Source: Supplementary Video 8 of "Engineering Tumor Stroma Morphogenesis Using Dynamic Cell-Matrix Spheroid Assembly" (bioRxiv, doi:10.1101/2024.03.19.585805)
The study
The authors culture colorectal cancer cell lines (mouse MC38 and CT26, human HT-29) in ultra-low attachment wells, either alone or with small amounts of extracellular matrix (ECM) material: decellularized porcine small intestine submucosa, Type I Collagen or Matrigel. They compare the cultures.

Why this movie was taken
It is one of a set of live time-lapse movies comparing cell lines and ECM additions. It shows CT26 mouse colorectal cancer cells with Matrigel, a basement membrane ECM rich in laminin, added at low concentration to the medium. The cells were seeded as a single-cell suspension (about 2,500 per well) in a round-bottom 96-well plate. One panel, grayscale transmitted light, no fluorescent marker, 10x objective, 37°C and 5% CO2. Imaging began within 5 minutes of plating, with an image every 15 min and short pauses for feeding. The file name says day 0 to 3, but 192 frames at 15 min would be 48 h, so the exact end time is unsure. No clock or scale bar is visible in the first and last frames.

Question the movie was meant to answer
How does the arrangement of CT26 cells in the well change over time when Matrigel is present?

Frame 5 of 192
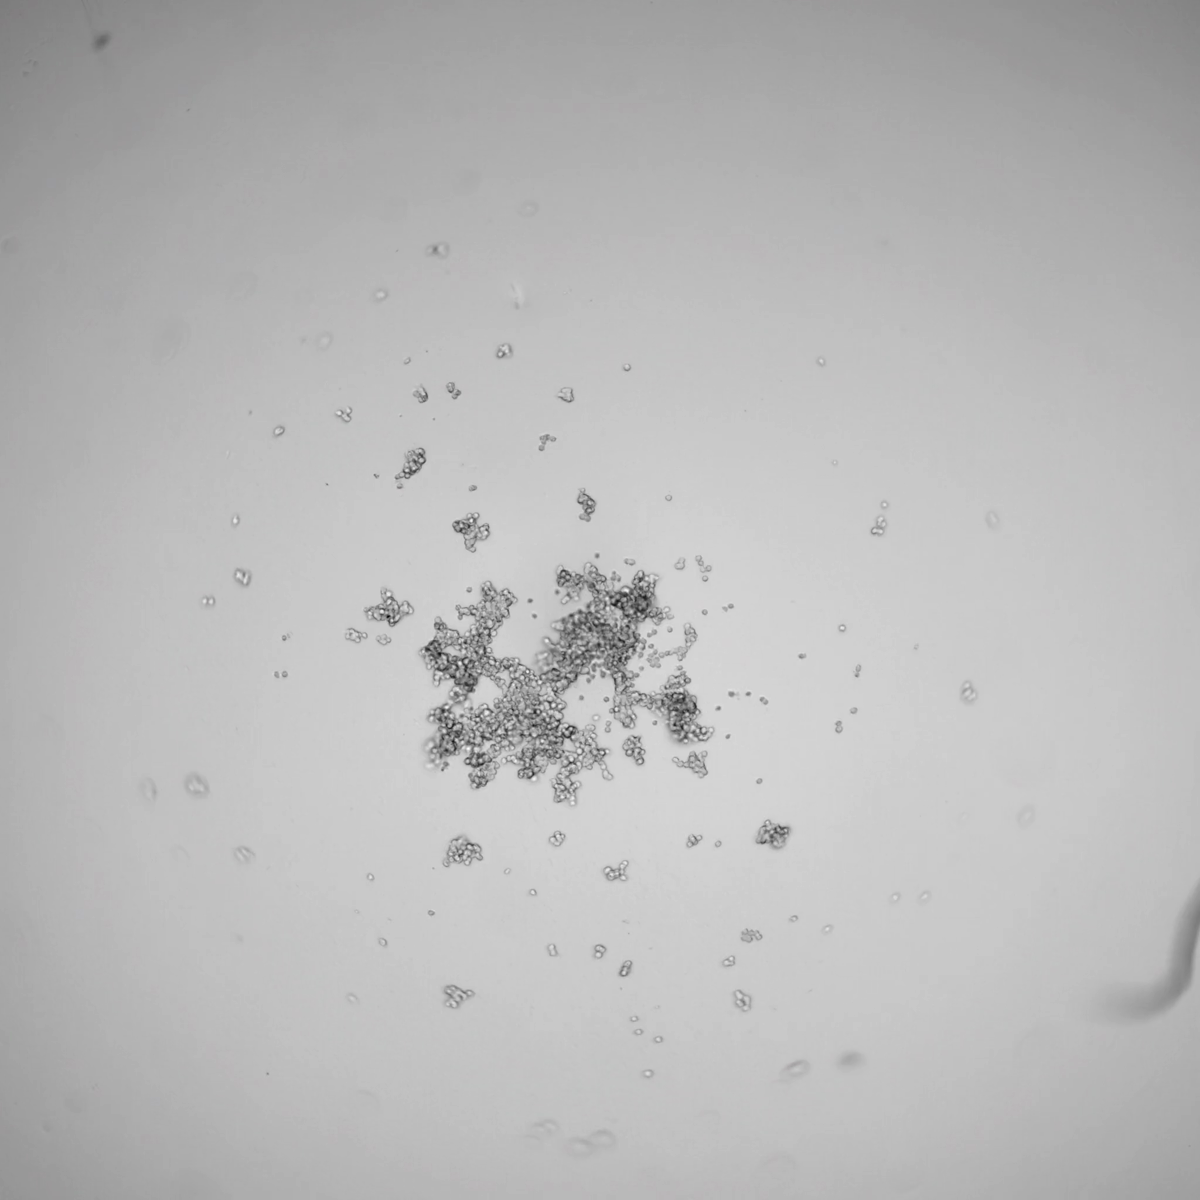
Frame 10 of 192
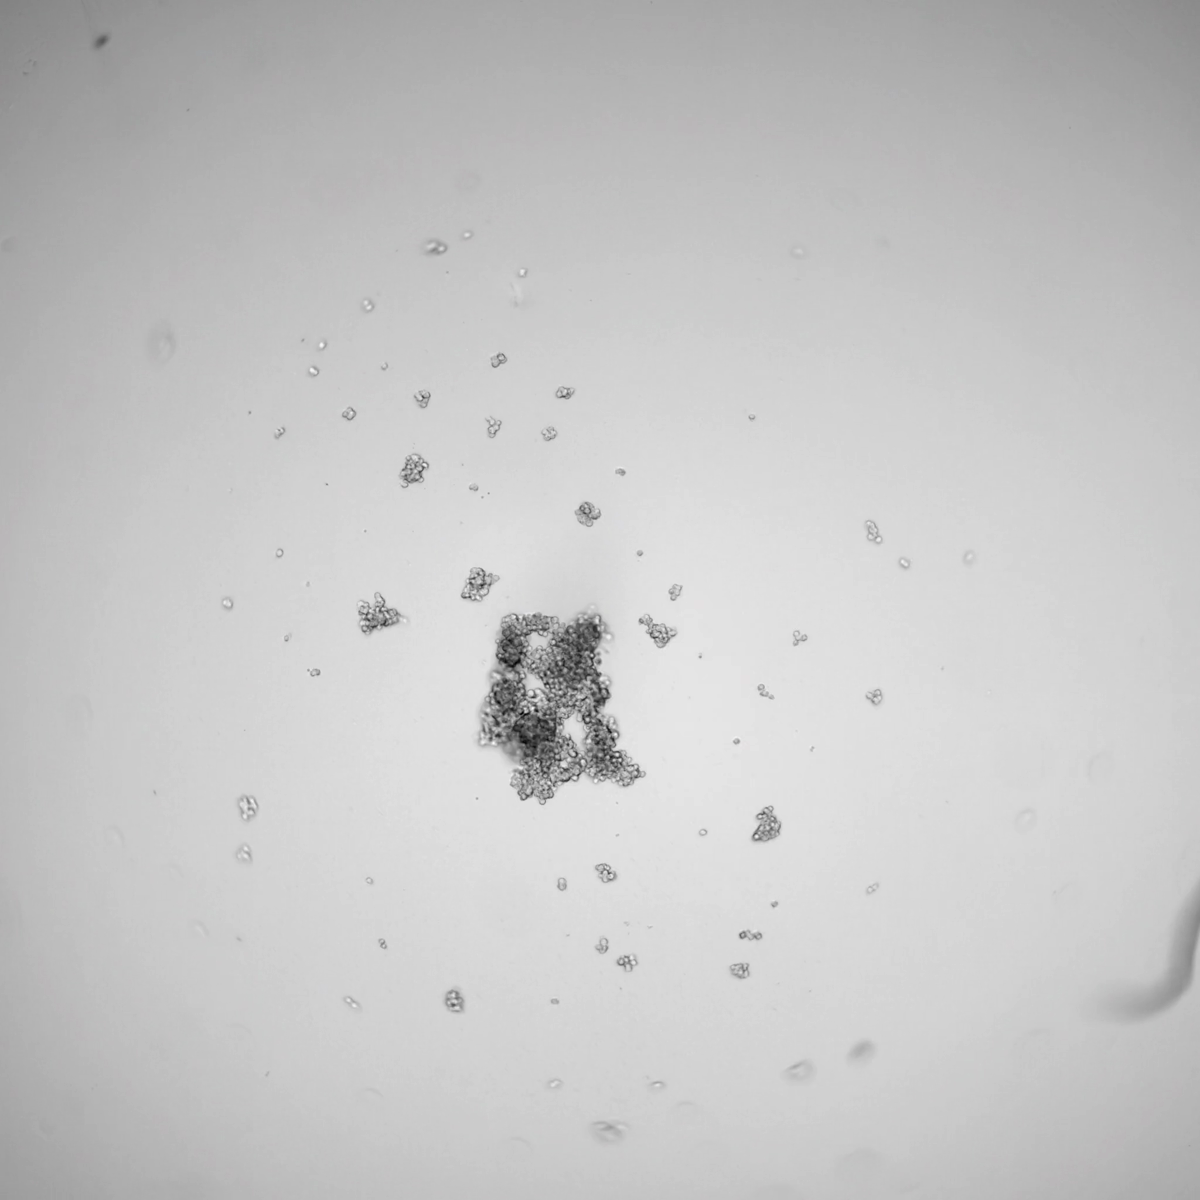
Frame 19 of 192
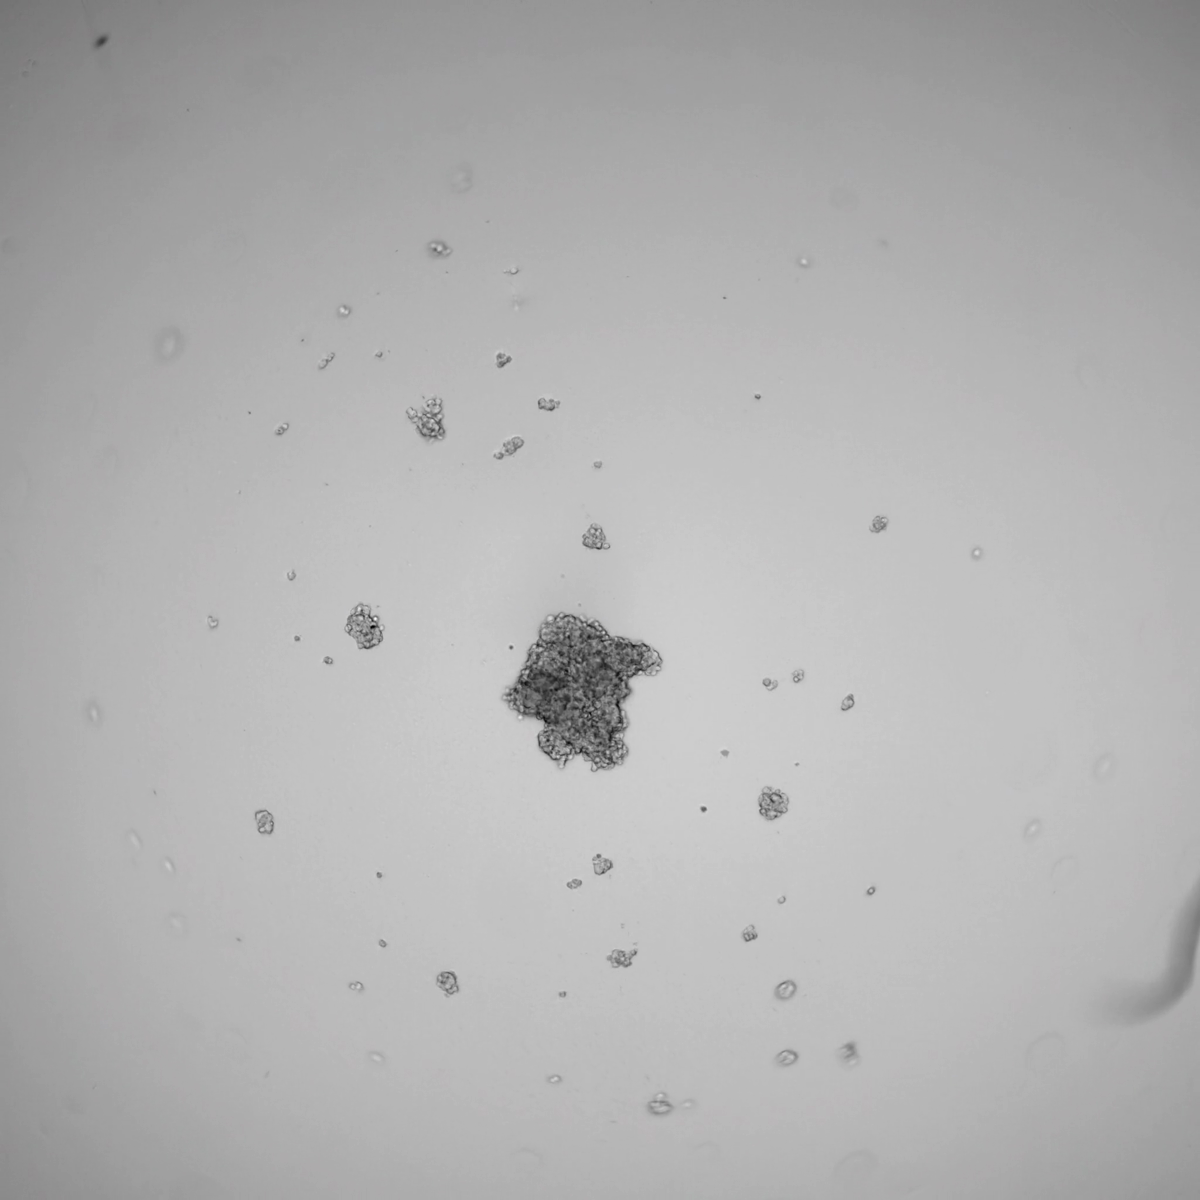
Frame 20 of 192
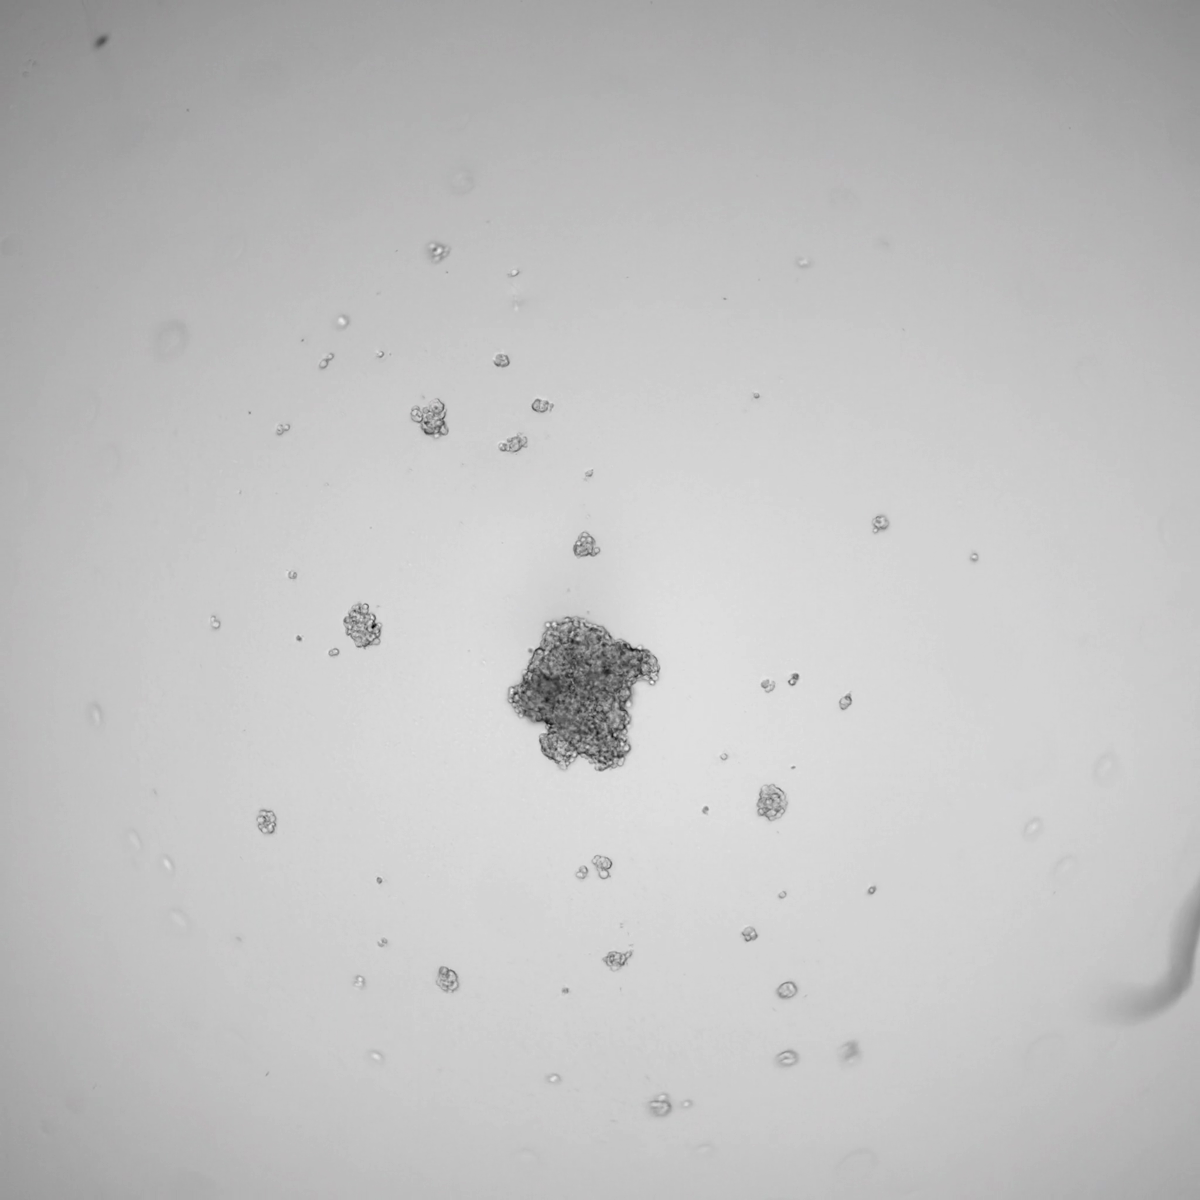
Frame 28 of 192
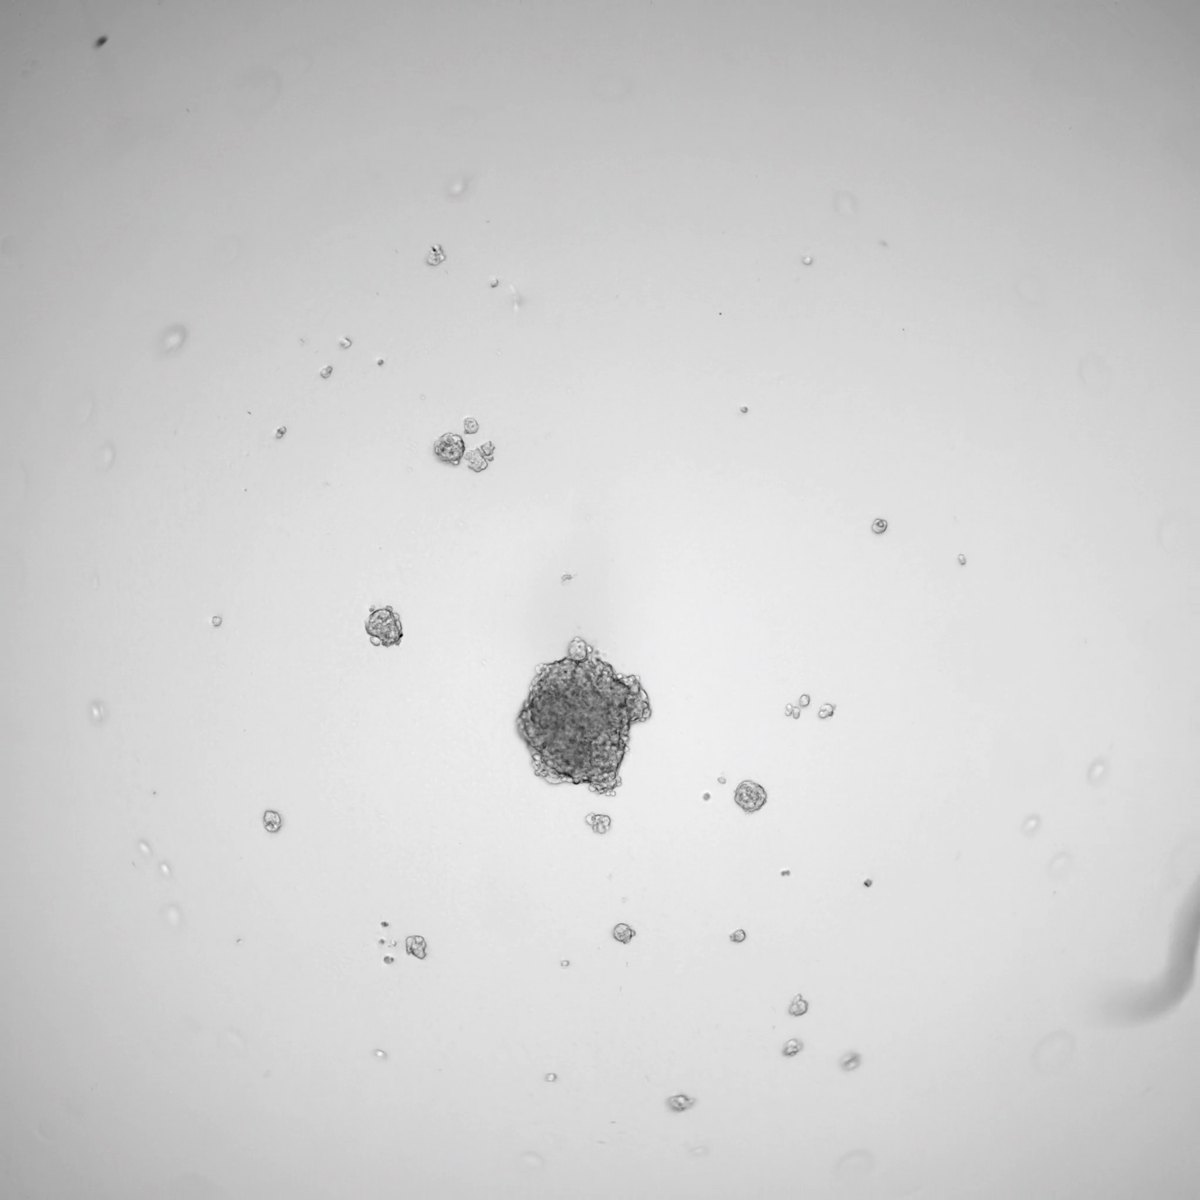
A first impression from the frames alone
An apparently anchored cluster holds still for about 32 h, then lets go hours before the spheroid reverses. Seen: this upper cluster stays almost in place from frame 5 to about frame 129 while neighbours and the spheroid travel. From about frames 131-137 it descends, and it keeps doing so. The spheroid, which had been climbing toward it, stops climbing around frames 145-158 and then moves down. Inference: the cluster may have been stuck to the wall or to an anchored piece of matrix, and its release would change the force balance across the layer. The notes mention a possible anchor, but not that its release precedes the reversal. Order in one well does not establish cause.

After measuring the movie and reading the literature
Stuck cell clump joins a well-wide shift
In one well, a small clump of tumour cells stays beside a fixed speck for over a day while its neighbours travel, and leaves about two hours before the main spheroid turns back; several other clumps and the spheroid's own sideways motion change earlier, so nothing shows that its leaving caused the turn.

CT26 cells with dilute Matrigel form one central spheroid, and leftover clusters creep toward it over the round well bottom. One cluster, beside a fixed dark speck, stayed put and left shortly before the spheroid turned back. Whether one caused the other cannot be tested: there is one such well, and no release experiment.

What is seen holds up. From frame 21 to 130 the cluster's net movement is about 5 px, while 3 of 3 tracked neighbours move 127-194 px. Fixed specks stay within a pixel. At frames 41-61 the cluster is drawn into a teardrop with its tail on the speck, parting and rejoining once. The speck is there from frame 1 and remains afterwards, so it is probably a particle on the plate, which is inference. Early attachment is likely.

The later hold is less sure. At frames 97-121 the cluster is blurred and the speck sharp; later this reverses. They were then probably at different heights. Moving neighbours blur too, and the cluster merges with other cells. It may have sat where the converging movement was nearly still, although a rough field fit predicts more motion than it shows.

The timing is mixed. The cluster departs at frame 134-135 and the spheroid's vertical motion breaks at 141-143, so the reported order is right, with a gap of about two hours. But the spheroid's sideways motion breaks at 128-132. Of 14 other moving objects, 13 turn more downward: 8 before the cluster and 5 after, or 7 of 12 without a doubtful track. The median vertical step of all objects rises from -0.6 to +1.3 px/frame between frames 91 and 135. This favours a wider change already under way, but 8 of 13 is no strong majority, and the spheroid kept climbing while others descended, so the well did not move as one rigid sheet.

The cause of the wider change is untested. A contracting matrix layer losing attachments, fluid drift and plate handling all remain. Shared steps at frames 131, 136 and 137, feeding pauses and the authors' own concern about plate movement keep handling open. The other movies give no valid test: my detector missed this cluster, though the MC38 Matrigel spheroid also reverses.

The preprint describes directed coalescence and proposes a mesh between clusters; aggregates pulled together and matrix-borne traction are known. What remains new is one held cluster in one well. Replicate wells with labelled matrix and tracer beads would decide.

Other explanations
1. c1's release triggers the reversal (about 10%). For: it precedes the spheroid's vertical turn by 7-8 frames, and 5 of 13 objects turn after it. Against: 8 of 13 objects and the spheroid's x motion change first. Not excluded.
2. A larger upper part of a matrix sheet detaches, c1 being one attachment (about 20%, overlaps the best reading). For: 2 upper-left objects break at 113-115. Against: lower objects break at 109-130, so no top-first order.
3. c1 was not held after about frame 90 but sat where the convergent field was nearly still (about 35%). For: c1 and the speck are at different focus; objects above descend and those below rise toward it. Against: the fitted field predicts 1.8 px/frame sideways at 101-110 and 1.4 down at 121-130 where c1 does not move, though only 2-6 near neighbours support this.
4. Fluid drift, feeding or plate handling moves everything (about 25%). For: feeding pauses, and the authors suspect plate movement matters; all-object steps of 2.0 to 2.8 px occur at frames 131, 136 and 137, and brightness steps at 128-129, near c1's departure. Against: the median velocity changes gradually from about frame 106.
5. Camera drift: excluded to 0.84 px. Exactly repeated frames: none, smallest frame difference 0.95.

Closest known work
Nearest opened: the source preprint itself (PMC11188064, read by its DOI). Same system; directed coalescence and a proposed mesh between clusters. Left as new: one held cluster, and a change of direction across this one well.
PMC5338862 (opened, passages): tumour aggregates in 3D Matrigel are pulled together by contracting cell cables. Same: smaller aggregates drawn to larger. Differs: melanoma inside a gel, visible cables, no fixed cluster or reversal in the passages read.
PMC9424768 (opened, passages): long-range traction through Matrigel plus collagen directs migration. Same: force through matrix. Differs: smooth muscle cells on a gel.
PMC11069407 (not opened, search abstract only): glioblastoma spheroids contract surrounding collagen.
Five searches were sent, four returned results, so absence from print is not established.

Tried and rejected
Correction from re-checking: 9 of 14 breakpoints precede c1, but one of those (121,683) does not turn downward, so the right count is 8 of 13. First tracking script gave no output, rerun at half size. Linked tracks lose c1 at frame 107; it was re-tracked by template from a hand-read seed at frame 131. That seed is off by about 10-18 px for c2-c4 in that one frame, so their breakpoints (133-141) are not used in the counts. Identities of c3 and the chain after about frame 155 are unreliable. Two-line fits force a single break on gradual changes. The hold detector failed its positive control. The high-gain view saturated. Pixel size was not calibrated. A final literature search was refused for lack of calls.

